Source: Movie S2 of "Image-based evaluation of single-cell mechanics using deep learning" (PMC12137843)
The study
The authors train neural networks to estimate the stiffness of single cells from microscope images, using mesenchymal stem cells and RAW264.7 cells (a mouse macrophage line), and compare the estimates with atomic force microscopy and deformability cytometry (DC).

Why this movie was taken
It illustrates the DC measurement as set up for RAW264.7 cells. Detached cells, suspended in 0.01% Pluronic F-127, are pumped through a PDMS chip with narrow constrictions (5 µm wide for these cells; 10 µL/min). Transit time through the first constriction region, compared among cells of similar diameter, serves as the stiffness readout. The view is a single greyscale panel with no fluorescent marker described; the outlines are the channel walls. The methods give a 20X objective and 250 frames/s in a 128 × 256 pixel region, but this file is 512 × 480 pixels, so its frame rate and magnification are uncertain. No clock or scale bar is visible in the frames supplied. Cell treatment and flow direction are not stated for this clip.

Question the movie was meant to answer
How do individual RAW264.7 cells move through the constrictions of the device?

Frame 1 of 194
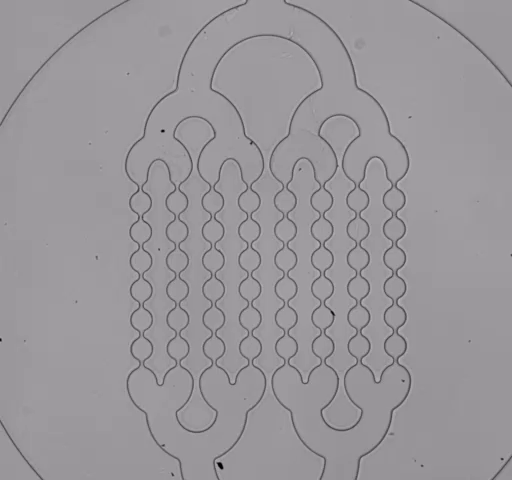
The system is a suspension of RAW264.7 macrophages that will be forced, one cell at a time, through gaps narrower than they are. Once detached, these cells round up, typically to about 10-15 µm, so a 5 µm neck must deform the whole cell. In other suspended cells, resistance to this comes from the actomyosin cortex under the membrane, the viscous cytoplasm and, when the squeeze is deep enough, the nucleus; macrophage membrane folds probably supply the extra surface needed. Pluronic F-127 limits sticking to the walls, so transit should mainly reflect deformability, though cell size, residual friction and local driving pressure also matter. That is why cells of similar diameter are compared at the first constriction, before earlier squeezing can alter them.

The branching channels divide the suspension among eight parallel lanes, each with six round chambers linked and bounded by seven necks, where a cell could partly recover its shape between squeezes. At present no macrophage can be identified in any neck or chamber: the lanes look empty, and the scattered dark specks, many outside the channels, are more likely debris than cells. This is therefore an unloaded baseline, with neither flow direction nor any cell deformation yet shown.

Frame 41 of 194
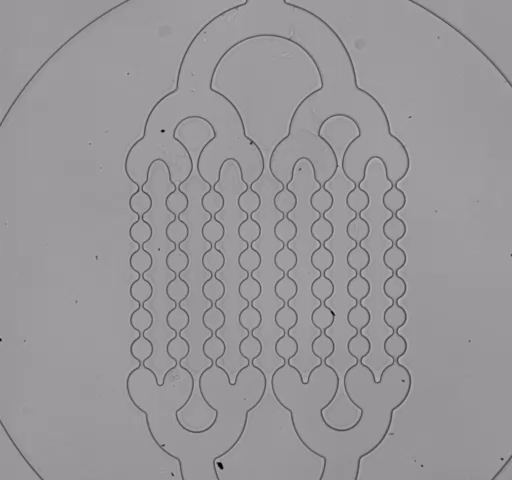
Macrophages have now entered the device and the squeezing has begun. The first comes in from the upper inlet at frame 14, and by frame 41 seven passages are complete: one each in the second, third, fifth, seventh and eighth lanes and two in the sixth. Every one runs from the upper pool to the lower, so flow direction is settled. The bodies are probably RAW264.7 cells: many are compact and round in the upper pools, very roughly 13-15 µm across if the necks are 5 µm wide. The third-lane passage is a ragged string, more like a loose cluster or debris-laden cell.

The first neck is the slow step for some cells. The eighth-lane cell seats there at frame 20, feeds a leading tongue through and is released only at frame 26; the fifth-lane cell waits from 29 to 33. Once through, each crosses the other six necks in three to five frames. Others, such as the second sixth-lane cell, clear the first neck in a single frame. Slow entry fits a cortex and cytoplasm that must yield before the whole body can follow, but size and local pressure also differ between cells.

At frame 41 the necks are empty again. The mottled body below the second lane appeared at frame 34, exactly when that lane's cell came out, and has not moved since. It is probably that cell, or material shed from it, stuck to the channel just beyond the last neck.

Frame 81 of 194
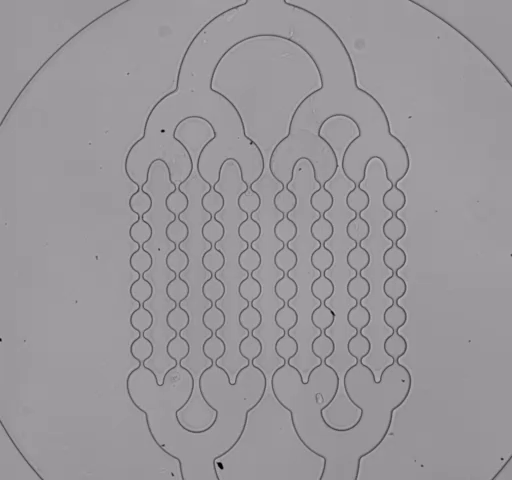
Macrophages keep passing through several lanes in parallel, and their first-neck waits differ widely. Six passages finish between frames 42 and 81: two each in the seventh and eighth lanes, one in the second and one in the sixth. The second-lane cell is the slowest. It seats at the first neck at frame 44, pushes a lobe through by degrees and gets free at frame 53, then crosses the rest of the lane in six frames. The first eighth-lane cell clears the same kind of neck between two frames, and the next one there waits three. From about frame 66 to 75 no cell passes, so the supply is uneven.

At frame 81 the faint body in the fourth lane is a cell just released from its first neck: it sat at the neck's mouth one frame earlier and is now inside the uppermost chamber. The elongated body beneath the sixth lane has just left that lane after entering it at frame 77. It is roughly 10 by 14 µm if the necks are 5 µm wide. Viscoelastic cells recover shape gradually, so this is probably residual stretch from the squeezes, with flow shear and motion blur possibly adding to it.

An exiting cell can also be held without any constriction. The first eighth-lane cell came to rest beside the lower divider tip from about frame 52 to 60 and then washed away. The mottled body below the second lane stayed put as another cell swept past it at frame 59, which supports a stuck cell or shed material.

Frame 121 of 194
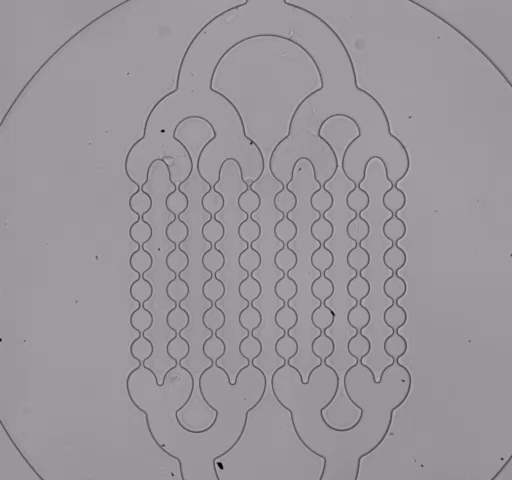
A new macrophage is now pressed into the mouth of the fourth lane's first neck, at the step the assay times. It came down the upper branches at frames 119-120 and at frame 121 caps the upstream side of the neck, where driving pressure pushes its leading edge into the gap while the cortex resists. It is a different cell from the one seen inside the chamber at frame 81: that cell ran on down the lane and came out, elongated, by frame 84.

Traffic is otherwise sparse, with almost nothing passing from frame 85 to 101. One eighth-lane cell shows that the first neck is not always the slowest. It gets through the first neck in about two frames (106-107), then sits above and in the second from 108 to 113, and leaves the lane stretched at frame 117. Its aspect ratio rose from about 1.2 in the upper pool to about 1.6 at exit, consistent with strain not yet relaxed, though motion blur could add to it.

A second body reached the divider tip above the first two lanes at frame 107 and has been lodged against it since 108. It is unconfined, so it is held there by weak adhesion, by the slow flow where the stream splits, or both. The elongated body below the sixth lane has been carried off. The mottled body below the second lane persists unchanged, as stuck material would.

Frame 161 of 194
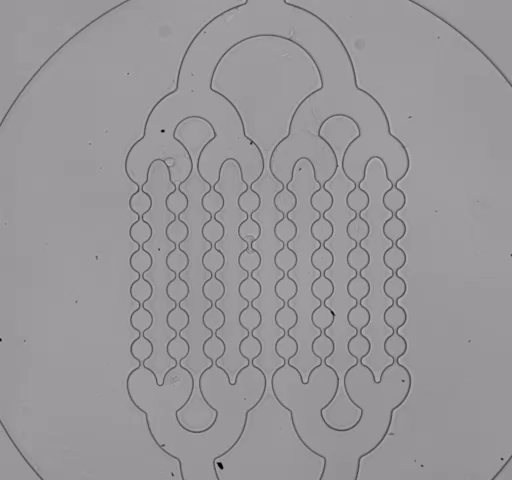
A large macrophage is now caught in the deformation this assay relies on, after the longest first-neck wait so far. In the fourth lane it straddles the third neck, with a lobe in each chamber and a narrow waist between, where cortex and membrane must bend sharply. It is not the cell at the first neck at frame 121, which slipped into the chamber by 123 and left the lane at 126. This one reached the first neck at frame 131 and stayed there 23 frames while a downstream lobe slowly grew; it then popped into the chamber at 154 and rounded up almost at once. The second neck held it only about three frames (155-157), and it rounded again at 158 before entering the third.

Its size is one likely reason for the long wait: in the upper pool it is about a fifth broader than most other cells. A stiffer cortex or a large nucleus, not resolved here, could add to it. In breast cancer cells, too, entry time into a constriction rises with cell diameter [PMC10786721]. The faster later necks could mean that the first squeeze softened or reshaped the cell, though pressure across the lane may also have changed.

While this neck was plugged, the parallel lanes kept working: cells passed the sixth lane (128-142), the eighth (144-150) and the seventh (150-153). The sixth-lane cell was elongated just after its first neck and rounder a frame or two later, so chambers do allow partial recovery. The body by the first divider looks rounder but has barely moved, so it is still held there.

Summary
Suspended RAW264.7 macrophages are pushed through necks narrower than themselves, so each cell passes only as fast as its cortex, cytoplasm and probably its nucleus can deform. The chambers between necks let a cell regain some shape. Times are given in frames, because the frame rate is uncertain.

The device is empty until frame 14. About 27 passages are then completed by frame 194, all from the upper pool to the lower, through every lane but the first. Seven finish by frame 41, six more by 81, two by 121 and four by 161, so supply is uneven. Most cells clear the first neck in one to nine frames and cross the remaining six in a few more. One large fourth-lane cell stayed at its first neck for 23 frames (131-153), needed about three for the second, straddled the third at 161 as a dumbbell and left by 166. Two bodies became stuck: one just below the second lane from frame 34, where a cell had emerged, and one on the first upper divider from frame 108. Both remain to the end.

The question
The movie answers the question well in outline. Macrophages usually arrive singly, seat at the mouth of the first neck, feed a leading lobe through, release suddenly, and then run down the lane, often leaving it elongated. The first neck is commonly the slowest, but not always: one eighth-lane cell paused longest at its second neck (108-113), and a third-lane cell that needed seven frames at the first was still held at the fifth at the end. Lanes work in parallel, so a plugged neck does not stop the others. Transit can be counted in frames but not converted to seconds or stiffness; at 250 frames/s, if that applied to this file, 23 frames would be about 0.09 s.

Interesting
First, the first-neck wait varied more than twenty-fold. The slowest cell was about a fifth broader than most, and in breast cancer cells entry time rises with diameter [PMC10786721], so size is a likely part of the cause. A stiff cortex or large nucleus could contribute; in a model of suspended cells, the nucleus limits whole-cell deformation more as it gets larger [PMC10366299]. Confidence is high for the wait, moderate for size and low for the nucleus. A live DNA dye, with altered lamin A/C or disrupted actin, in cells of matched diameter would separate these.

Second, that cell passed its second and third necks far faster than its first. The first squeeze may have softened its cortex or left it partly stretched, although it looked round in the chambers between. Confidence is moderate for the change in speed and low for softening; changing lane pressure is an alternative. Rerunning cells after a defined rest, with lane flow mapped by beads, would test it.

Third, some cells leave the lane still stretched; one eighth-lane cell went from an aspect ratio of about 1.2 to about 1.6. This may be viscous or cytoskeletal memory. Confidence is moderate, since motion blur and shear also elongate. Faster imaging after exit would measure the recovery time.

Fourth, two bodies stuck despite Pluronic, and a third rested on a lower divider (about 52-60) before washing away. Adhesion could lengthen transit independently of stiffness. Confidence is low to moderate, because slow flow at a divider tip can also hold a cell. Integrin blockade or more Pluronic would test this.

